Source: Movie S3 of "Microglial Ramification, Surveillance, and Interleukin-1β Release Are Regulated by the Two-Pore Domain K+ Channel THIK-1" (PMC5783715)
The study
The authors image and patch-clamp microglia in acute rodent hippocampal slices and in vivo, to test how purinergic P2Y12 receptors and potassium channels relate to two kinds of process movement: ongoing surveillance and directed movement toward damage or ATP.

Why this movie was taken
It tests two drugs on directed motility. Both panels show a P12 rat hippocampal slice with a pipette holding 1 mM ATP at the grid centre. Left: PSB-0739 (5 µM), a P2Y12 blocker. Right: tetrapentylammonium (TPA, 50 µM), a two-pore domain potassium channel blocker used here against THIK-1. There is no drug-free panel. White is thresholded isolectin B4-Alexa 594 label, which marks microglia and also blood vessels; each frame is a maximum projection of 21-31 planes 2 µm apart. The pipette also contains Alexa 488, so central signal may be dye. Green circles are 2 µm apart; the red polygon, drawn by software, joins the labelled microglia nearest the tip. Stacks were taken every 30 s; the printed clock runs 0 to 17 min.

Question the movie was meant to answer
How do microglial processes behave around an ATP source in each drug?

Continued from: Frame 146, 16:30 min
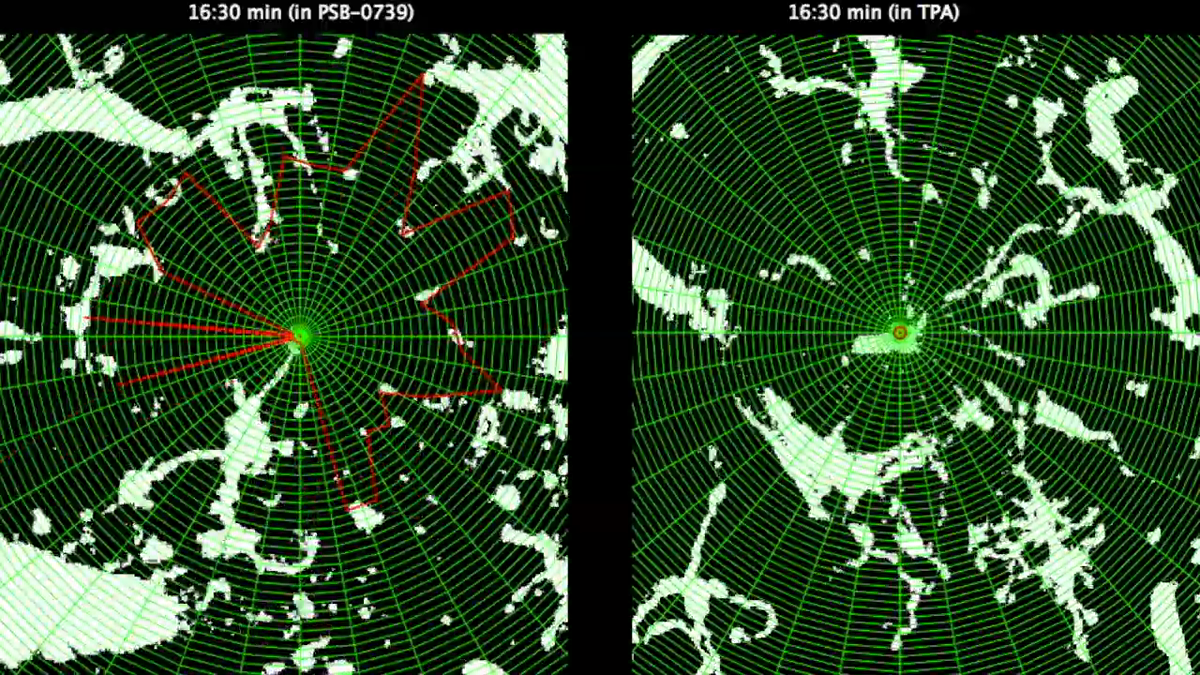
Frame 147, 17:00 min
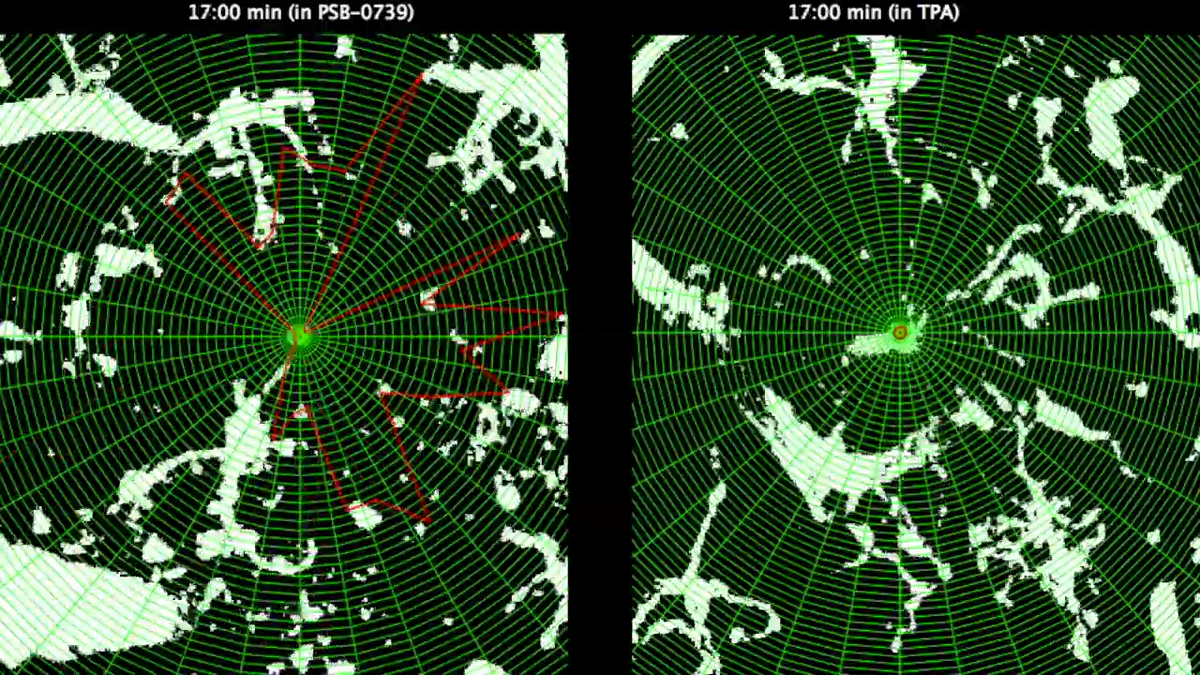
With PSB-0739, microglia end the recording without a shared move onto the ATP source. The nearest cell's horn loses its end patch and its clear shaft now stops about 7 µm from the centre; a gap also opens at its base, while the remaining piece thickens. Its run of advances has therefore stopped, and it has either withdrawn by several µm or thinned below threshold; a separate central patch may be dye. The broad process above thickens at its end and falls back by about 2 µm. Both inward moves thus stall together, which fits surveillance better than escape from block, although one stack cannot settle it. The partner horn straightens at about its old radius. The polygon's new spikes follow recounted fragments and central signal.

With TPA, processes remain clustered in a patch at the source about ten minutes after closure, and an outlying shaft pointing inward becomes more continuous.

Together, the slices fit a need for P2Y12 signalling in coordinated attraction and little need for a TPA-sensitive current, without proving either: there is one slice per drug, and without a drug-free panel normal speed cannot be compared.

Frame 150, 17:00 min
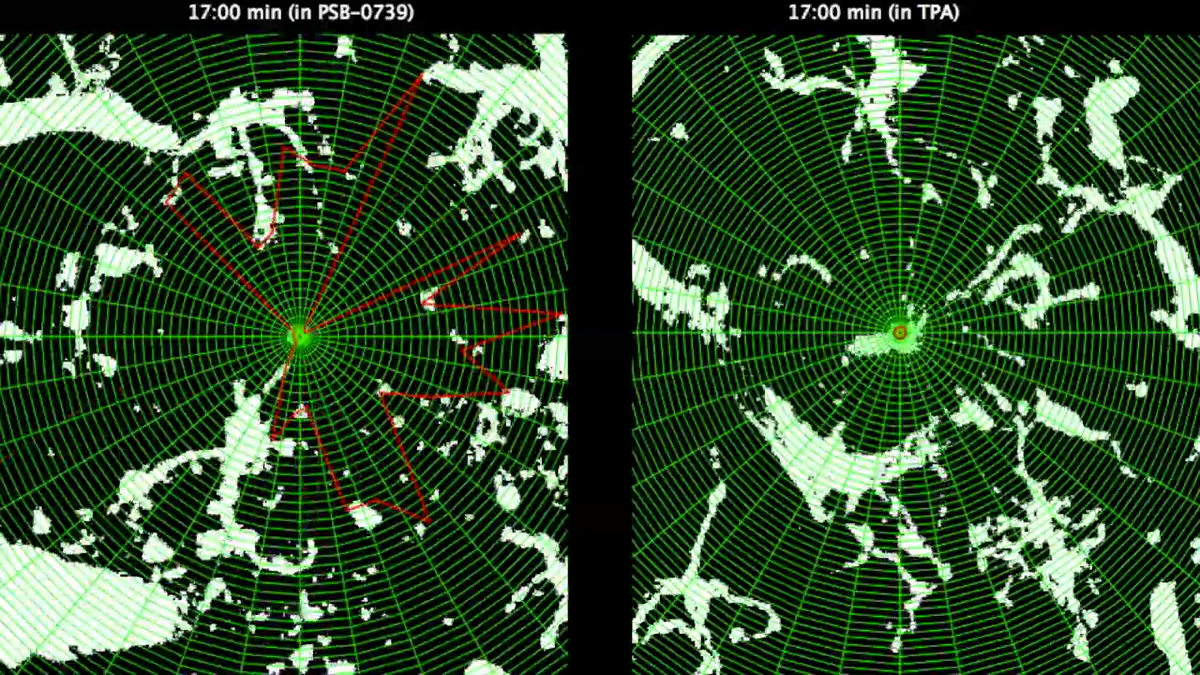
Neither set of microglia can be followed further, because the clock stays at 17:00 and the same final stack is held. The stillness is not a pause in motility, and it adds no retention time in TPA. With PSB-0739, the nearest cell's horn still points at the ATP source with its neighbours spread widely around it, so whether it would have regrown, withdrawn or drawn others in remains open. With TPA, the processes are still gathered tightly at the source.

The movie does not show that TPA blocked THIK-1 in these cells. From other work, TPA suppresses the tonic THIK-1 current of microglia in slices (PMC6916289), so the dispensability of that current for attraction rests on such recordings. It is also not settled: in organotypic cultures, depolarising microglia optically slowed their chemotaxis (PMC7798195).

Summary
Microglia constantly extend and retract fine processes. From other work, ATP and its product ADP activate P2Y12 and steer these processes toward damage. At 00:00 neither slice had a ring of processes around the ATP source. With TPA, processes advanced within the first minute, and label then swept inward as a wave, densest 20-30 µm out at 04:30 and 10-20 µm out at 06:00, probably a front of fine tips. It surrounded the tip by about 07:00. The gathered ends then shrank into a compact, increasingly one-sided patch that stayed at the source to 17:00, while shafts thinned and larger branches stayed put, suggesting that membrane moved into the tips without the cells migrating.

With PSB-0739, the strand at the tip withdrew from 05:30, to about 12 µm by 08:00. Other processes moved, but did not converge: one above the source came in from about 25 to 15 µm by 04:30 and had withdrawn by 09:00. From 14:30 to 16:30 one process on the nearest cell grew from about 13 to 2 µm, and from 15:00 the one above gained about 6 µm; both fell back or lost label at 17:00. No ring formed. Surveillance thus continued while coordinated attraction was missing.

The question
The movie answers the descriptive question clearly, and the mechanism only partly. With TPA, microglial processes converge on ATP and stay there; compare 00:00 with 07:00 and 17:00. With PSB-0739, they keep remodelling without collective convergence, leaving a broad open zone at 10:30 and 14:00; the single process at 16:00 is the exception. This fits a need for P2Y12 in steering, as another P2Y12 blocker also abolished process attraction to ATP in slices (PMC7769883), and little need for a TPA-sensitive conductance. The TPA sequence resembles a drug-free ATP-pipette movie from the same study, where a cloud of tips also closes in and compacts at the tip, but starting distances differ, so partial slowing by TPA cannot be judged. There is one slice per drug, and the movie does not show that THIK-1 was blocked. In a companion movie without an ATP source, one microglia in TPA lost much of its arbor while one in PSB-0739 stayed ramified, which suggests that surveillance and attraction depend on different signals. Optical depolarisation slowed chemotaxis in cultured slices (PMC7798195), so membrane potential may still matter. Dye may exaggerate the central cluster, but not the inward movement farther out.

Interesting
1. The PSB-0739 cell with the strand near the tip at 00:00 lost it, then sent a thin process back by 16:00, as the process above also lengthened. This could be repeat surveillance or agonist outcompeting the blocker near the tip; both moves stalling at 17:00 leans toward surveillance, with low confidence. Vary ATP and blocker doses, repeat in P2Y12-null slices, and include ATP-free pipettes.

2. With TPA, shafts became beaded while label gathered at the source, and the drug-free movie shows similar thin strands. Cells may redistribute a limited membrane supply into leading ends, with moderate confidence. Labelled area fell by about a fifth to a third in both slices, including in vessels, so fading or focus change at a fixed threshold could produce some gaps. Volume imaging with separate membrane and cytoplasmic reporters would test this.

3. With TPA, the vessel-like band beside the source was continuous at 00:00, thinned over the first minutes and was broken by about 06:00, as processes converged. Vessel-associated microglia may have moved processes off it. Confidence is very low, because the largest vessel in PSB-0739 lost about 40% of its labelled area without any convergence. Separate vessel and microglial labels, with an ATP-free control, would distinguish these.

